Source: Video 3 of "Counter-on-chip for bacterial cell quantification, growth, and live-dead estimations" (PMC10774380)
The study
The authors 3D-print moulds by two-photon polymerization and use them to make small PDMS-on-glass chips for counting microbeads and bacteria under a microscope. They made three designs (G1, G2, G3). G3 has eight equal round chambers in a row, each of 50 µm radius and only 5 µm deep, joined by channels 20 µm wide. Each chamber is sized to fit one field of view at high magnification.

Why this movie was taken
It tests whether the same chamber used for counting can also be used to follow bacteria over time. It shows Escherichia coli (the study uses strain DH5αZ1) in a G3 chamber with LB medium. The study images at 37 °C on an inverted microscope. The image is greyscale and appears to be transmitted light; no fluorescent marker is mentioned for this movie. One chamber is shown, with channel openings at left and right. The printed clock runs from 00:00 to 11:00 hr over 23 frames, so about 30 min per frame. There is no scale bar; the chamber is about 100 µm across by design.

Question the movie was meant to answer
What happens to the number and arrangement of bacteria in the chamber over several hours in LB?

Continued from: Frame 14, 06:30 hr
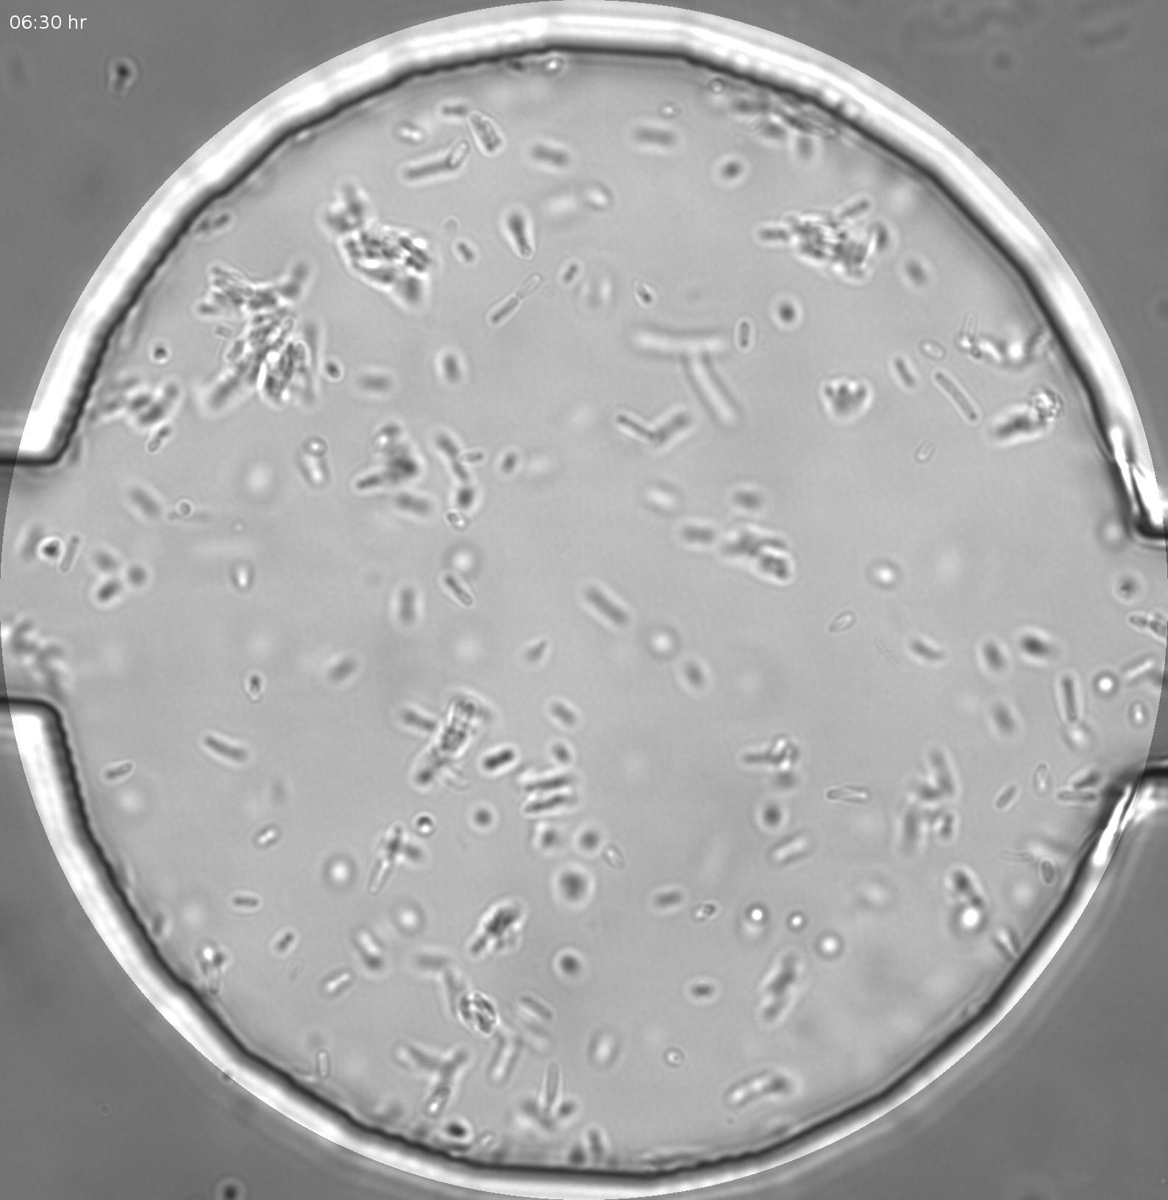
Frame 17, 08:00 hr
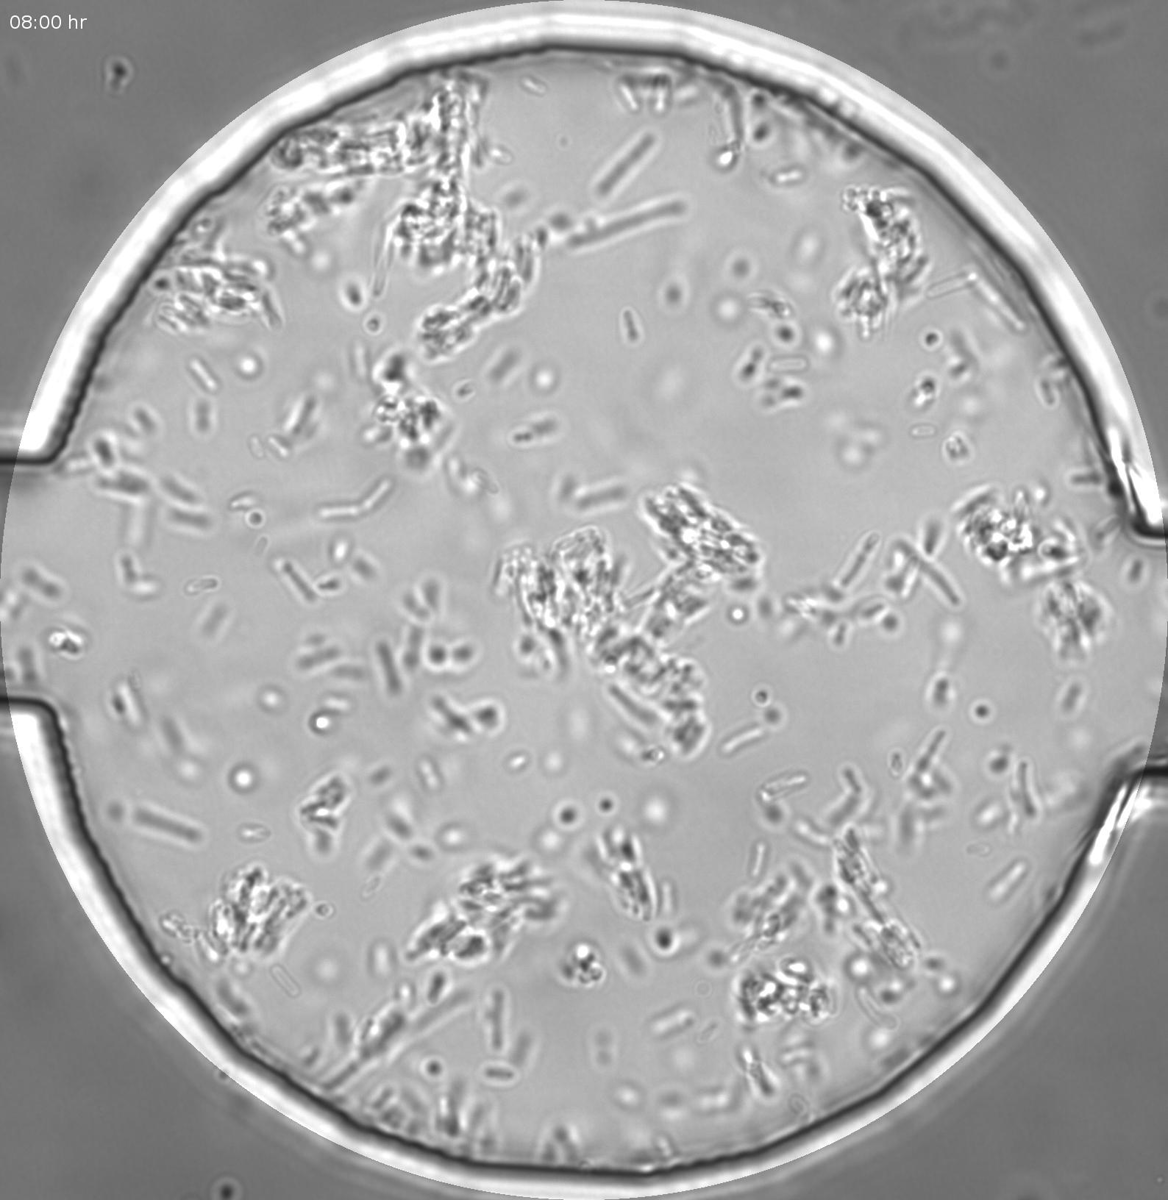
The bacteria are multiplying faster, and aggregation is gathering more of them into larger clumps. I estimate 350–450 cells, against 180–220 at 06:30. That is roughly one doubling in 90 min, if immigration is small, still slow for LB, and overlap in the clumps makes the count uncertain. Rods lying end to end or bent into V shapes suggest continuing division, and filaments about 10–15 µm long show that some cells still elongate without separating.

The largest aggregates are now branched and open, about 20–25 µm across, one at the centre and another in the upper left. The central one was absent at 07:30, when only smaller clumps lay there, so it assembled by clumps joining or drifted in; growth alone is too slow. A band of cells lining the upper-left wall at 07:30 had broken up or shifted by 08:00, so its wall contact was probably weak. Higher density should make collisions more frequent, while many cells still remain free.

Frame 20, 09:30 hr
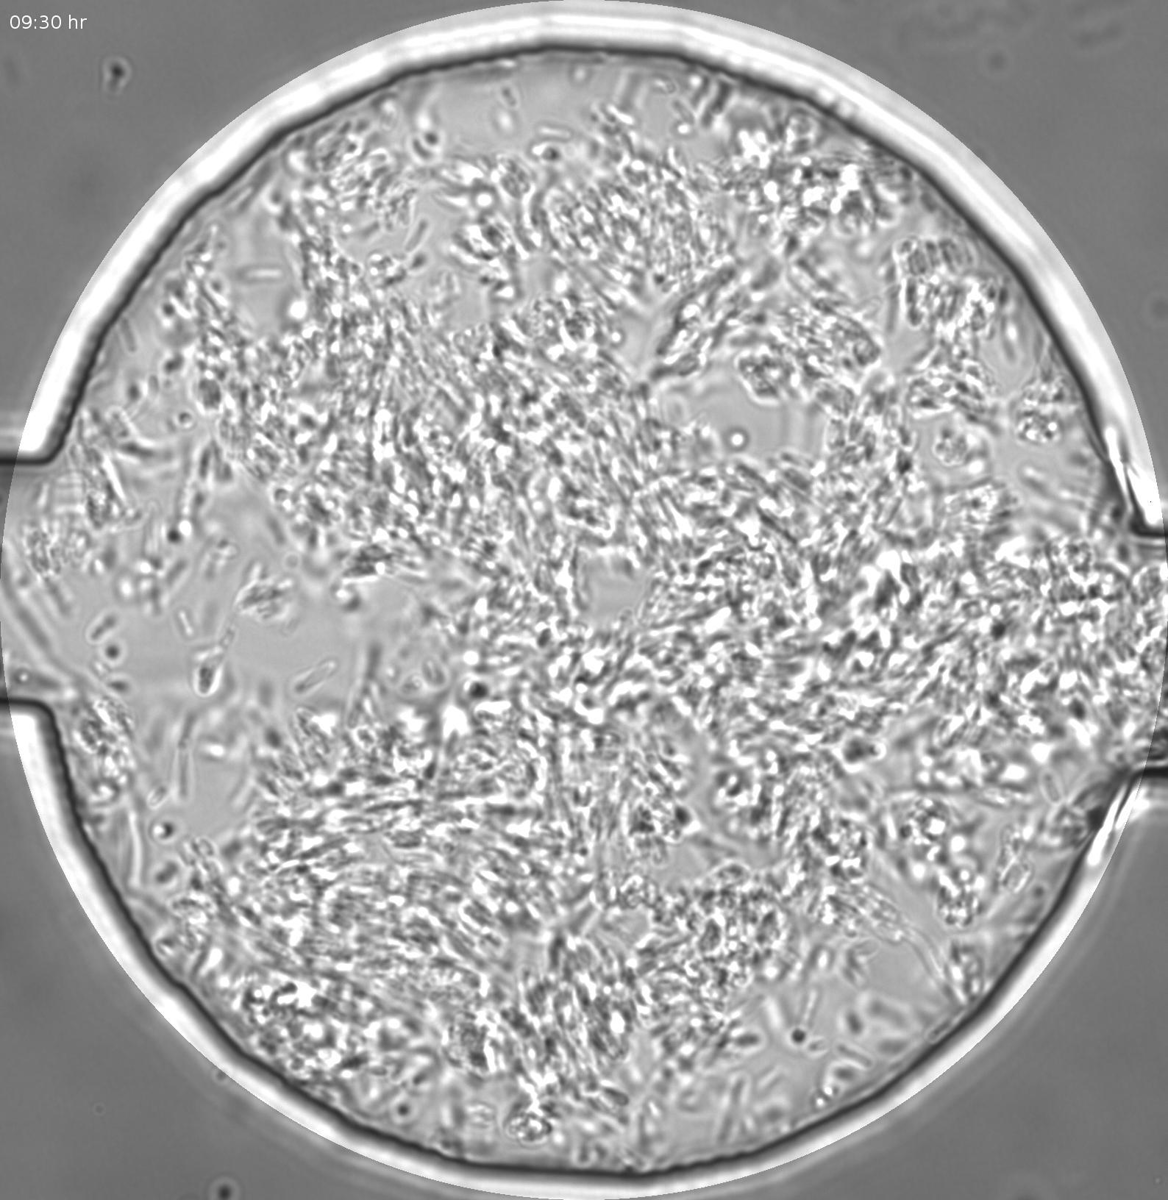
The bacteria have gone from scattered clumps to a nearly continuous, porous network, probably because growth and sticking now add to each other. At 08:30 separate aggregates of about 15–25 µm still lay among free rods. By 09:00 a mass roughly 40 µm across filled the lower centre, and dense cells cover about half the chamber; by 09:30 they cover roughly three-quarters. Merging must explain much of this rearrangement, since division alone could not link distant clumps so fast.

The chamber fills unevenly. The right half leads from 08:30, and the right opening holds a dense mass at 09:00 and is packed by 09:30, while the area inside the left opening is still largely clear. Cells arriving from the right channel, or growth concentrated there, would both give this pattern.

I roughly estimate 1,200–2,000 cells, against 350–450 at 08:00. That is about two doublings, faster than before, unless incoming clumps contributed substantially. Large aggregates may also retain daughters that would otherwise wash out.

Neighbouring rods lie parallel in patches, as also seen in single-layer E. coli colonies growing under agarose [PMC6180060]. Open pockets persist, so the cells cohere rather than spreading evenly. The anchored cluster near the right opening can no longer be distinguished.

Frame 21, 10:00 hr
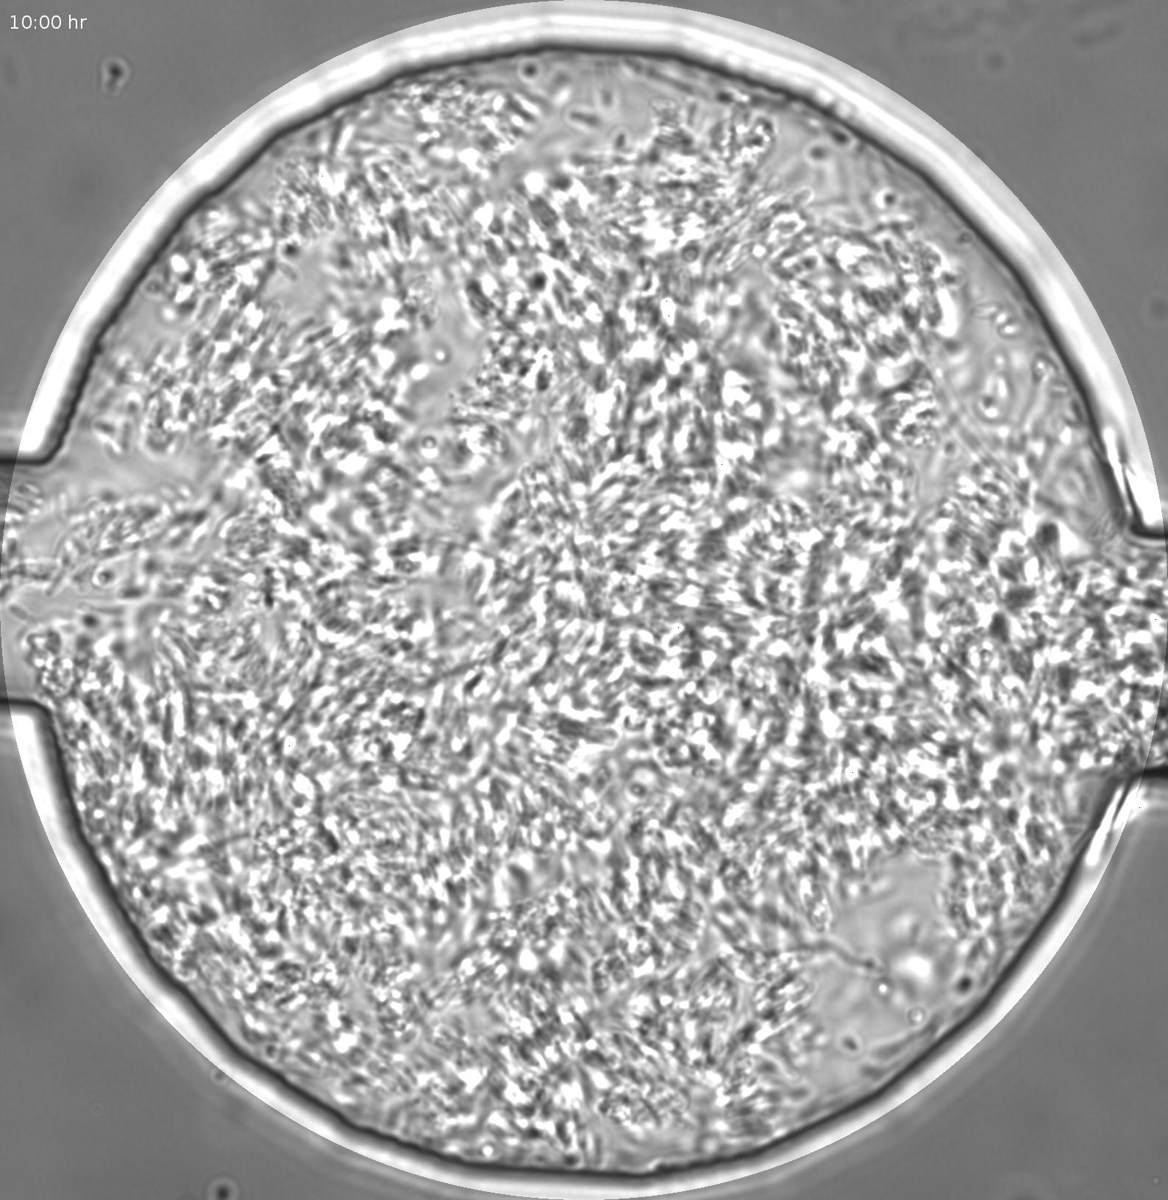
The bacteria are filling the gaps in their network, turning linked clumps into a nearly continuous mass over roughly 85–90% of the chamber. The pockets right of centre and much of the open area inside the left opening are now occupied, so the left half has caught up with the right. Bright, blurred overlap suggests that cells are also stacking through the 5 µm depth, so coverage understates growth and counting individuals is no longer reliable.

My rough guess is 2,000–3,000 cells, up to one doubling in 30 min, though clumps drifting or being pushed in could contribute. That is above 5 × 10¹⁰ cells per mL, well beyond a typical saturated LB batch culture. The chamber therefore probably receives nutrients or cells through its channels.

The mass is still mobile. The sparse zone beside the lower-right wall persists, but it has shifted inward over ground where clumps lay and has lost most of its loose rods, and the parallel patches have changed position and direction. Free rods persist beside the upper-right wall, so not every cell has joined.

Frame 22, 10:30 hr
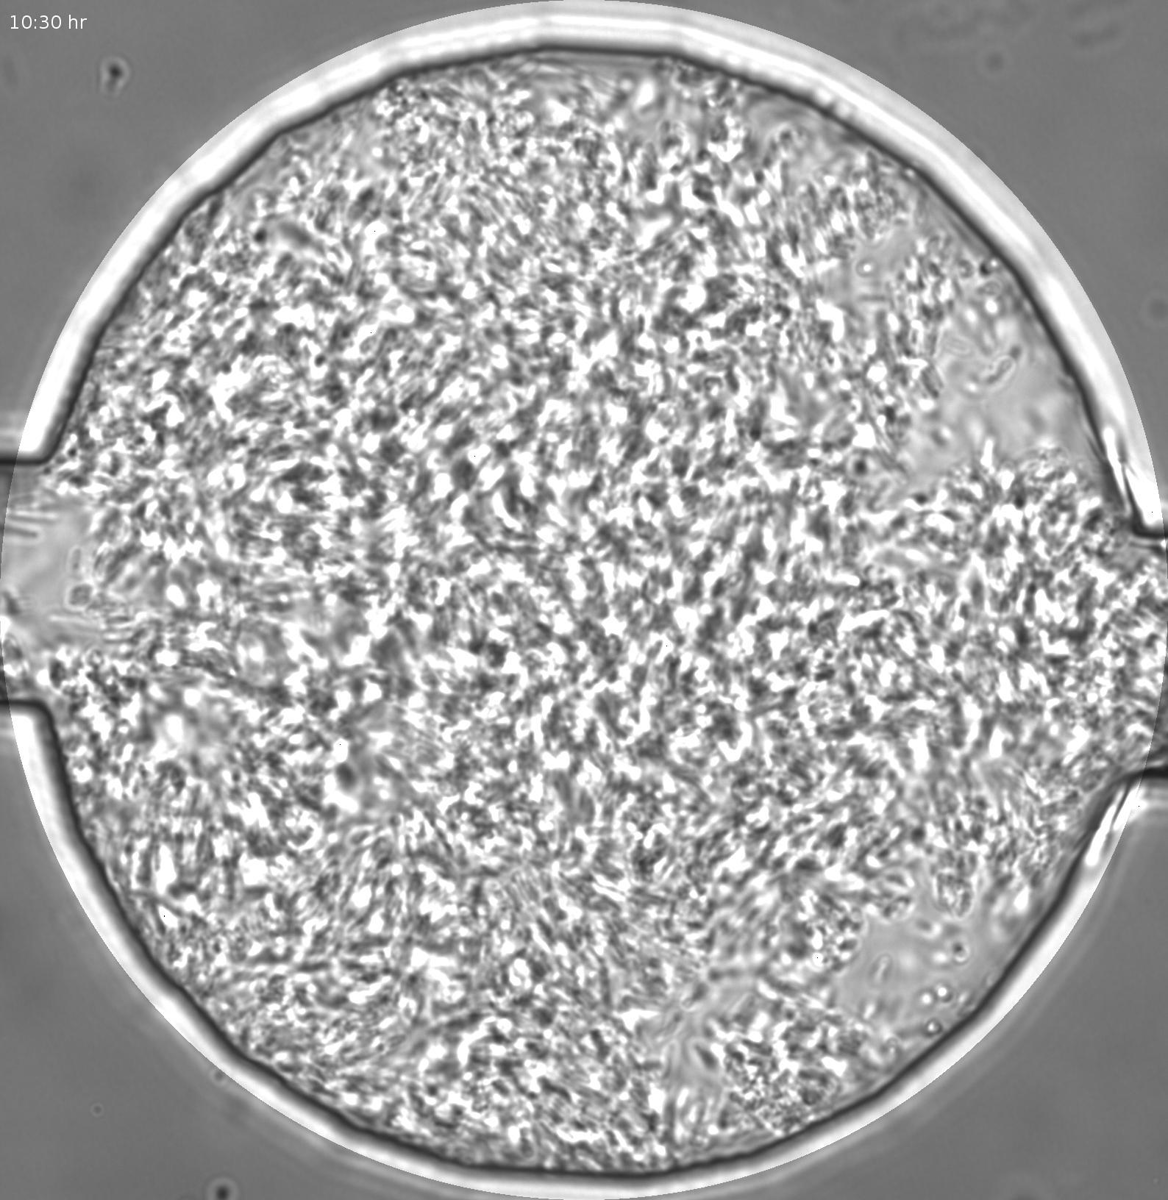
The bacteria now occupy nearly the whole chamber, roughly 95% by area, and further growth is probably going mainly into thickness and tighter packing. The pockets left of centre and along the upper wall have closed. The dense front now stands within about 7 µm of the left edge, but the left opening itself is clearer than at 10:00: the bundle of cells and loose rods lying there have mostly gone, either gathered into the front or carried out through the channel. Division, pushing by neighbours and inflow through the packed right opening could all contribute; one half-hour step cannot separate them.

My 2,000–3,000 estimate at 10:00 was probably low, since it roughly equals one full layer of flat rods, and the overlapping, blurred cells suggest several layers. Individual divisions can no longer be followed.

The mass still rearranges rather than jamming. A clear pocket has become more distinct beside the upper-right wall, while the lower-right pocket has shifted and partly filled. Such gaps persist even at this density, consistent with cells that cohere instead of spreading evenly, although local flow could also keep them open.

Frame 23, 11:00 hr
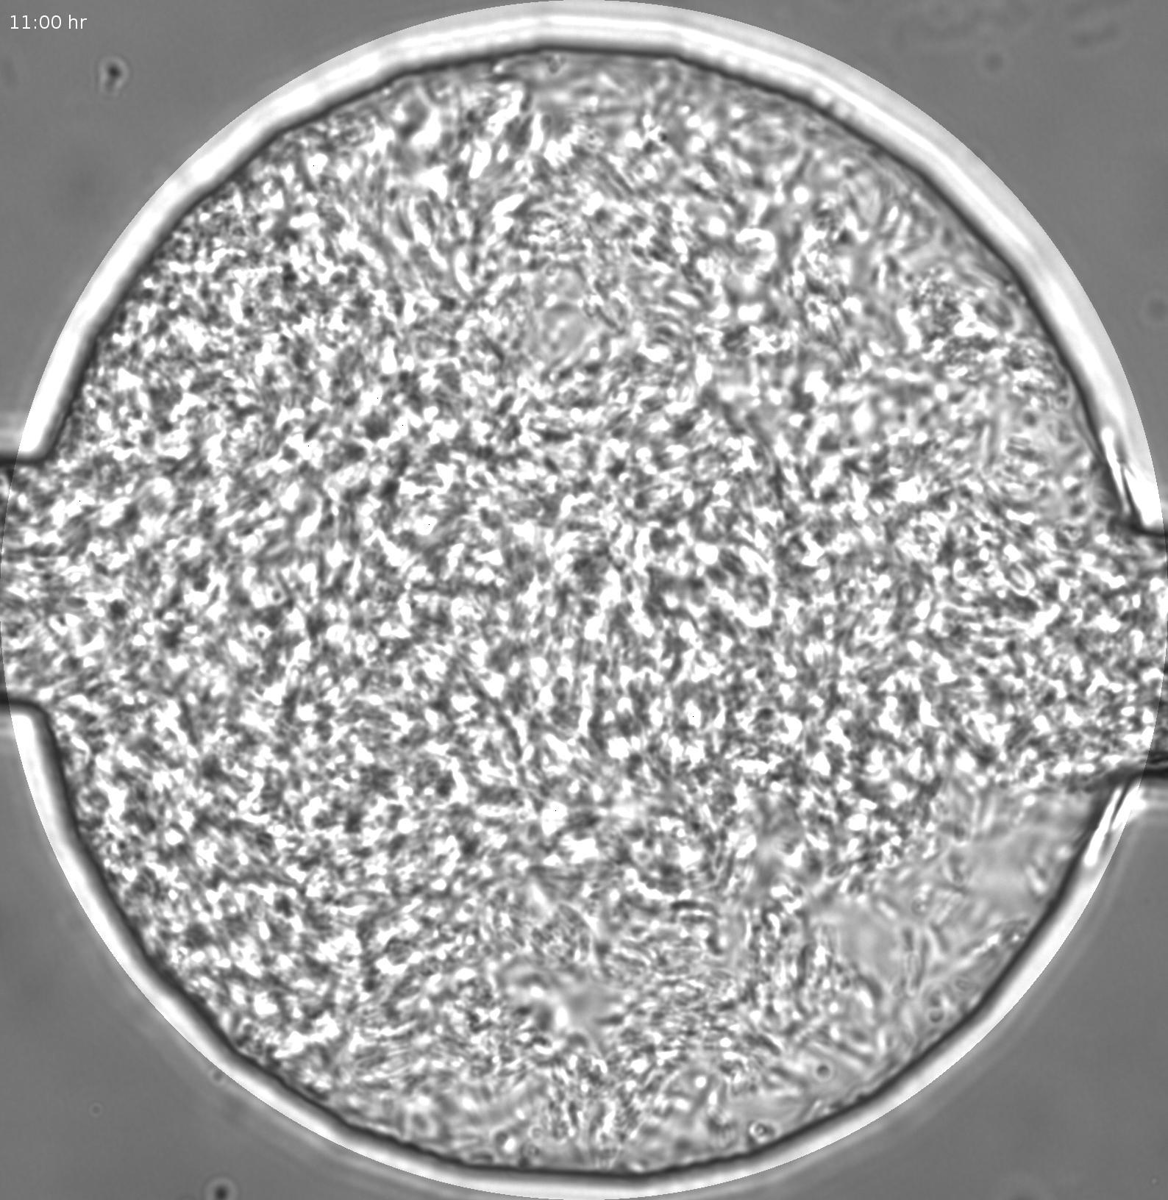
The bacteria now fill the chamber from one channel to the other, and the crowded mass has spread into the left opening. Cells occupy the clear 7 µm or so that remained there at 10:30, and the upper-right pocket has filled with rods. Growth pressure probably drives some of this outward spread, but flow or cells arriving from the channels could do the same.

Redistribution is at least as evident as growth. The lower-right region is now thinner over a wider area, with individual rods visible, and a new sparse patch has opened at lower centre. Cells must have moved out of these places, so the mass remains fluid, and I can't confirm my suggestion that growth was going mainly into thickness.

From roughly 90 founders, the chamber probably now holds several thousand cells, equivalent to about five to six net doublings in 11 h, mostly after 06:30. Overlap prevents a real count, and nothing here shows whether division is slowing.

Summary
Each E. coli rod elongates, divides at mid-cell and releases daughters that can drift, stick to neighbours or leave through the channels. Crowding therefore reflects division, adhesion and exchange together. From 00:00 to 05:00 about 80–95 scattered founders rose only to 125–140, with no rise before 01:00 and no clear net growth between 02:00 and 03:30. Lag, slow division or loss of daughters could explain this. Free rods were completely reshuffled in each half hour after 00:30, but a few attached rods near the right opening kept their places and lengths for about 8 h and did not multiply. Compact clumps appeared at 04:30, disappeared, and returned by 05:30; by 06:30 aggregates about 10 µm across sat among 180–220 cells. They formed too fast for division alone, so cells probably gathered or clumps drifted in. The population reached roughly 350–450 by 08:00 and perhaps 1,200–2,000 by 09:30, when merging clumps formed a porous network that was denser on the right, with the right opening packed first. Cells covered about 85–90% of the chamber at 10:00 and 95% at 10:30. By 11:00 they stretched from channel to channel, probably several layers deep, yet pockets kept opening and closing, so the mass was still rearranging. The accumulation suggests that nutrients, cells or both entered through the channels.

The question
The number of bacteria rises from under 100 to probably several thousand, slowly until about 05:00 and steeply after 06:30. Their arrangement changes from dispersed single rods (00:00, 03:30) to aggregates (06:30, 08:00), then a network (09:30) and a nearly chamber-filling mass (10:00–11:00). The movie answers the arrangement part clearly. It answers the number part only partly: the increase is unmistakable, but overlap prevents counting from about 08:00 onward, and the open channels prevent separating division from immigration and loss. Half-hour intervals also hide lineages, so no doubling time can be stated. In the first interval most cells moved only about 3 µm, far less than later, so its true length is uncertain. Whether growth had stopped by 11:00 is not shown.

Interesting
Free cells formed compact clumps from about 04:30 and lasting ones from 05:30. Clumping is clear, but its cause is not: antigen 43, fimbriae, released DNA or polymer bridging are all possible. In another K-12 strain, antigen 43 and motility are both required and clumping strengthens with density [PMC5056481]. Compare Δflu and Δfim mutants, or add DNase, and follow mixed fluorescent strains to separate gathering from clonal growth; in Pseudomonas that test showed both [PMC10382557].

Net accumulation accelerated as clumps enlarged, and the right side filled first. Aggregates may keep daughters that would otherwise wash out, or slow-starting cells may simply have reached faster growth while clumps flowed in from the right. I have low confidence in retention. Sealing the channels, or imaging them and neighbouring chambers every minute or two, would separate these.

Filaments about 12–16 µm long were present from the first frame and recurred at 02:30, 04:00 and 07:00. Long cells are clear, but their fate is not. DH5α strains carry recA1, so RecA-dependent SOS arrest is an unlikely cause; a division or chromosome-segregation fault is a guess. Membrane, DNA and FtsZ labels with faster imaging would show whether they divide.

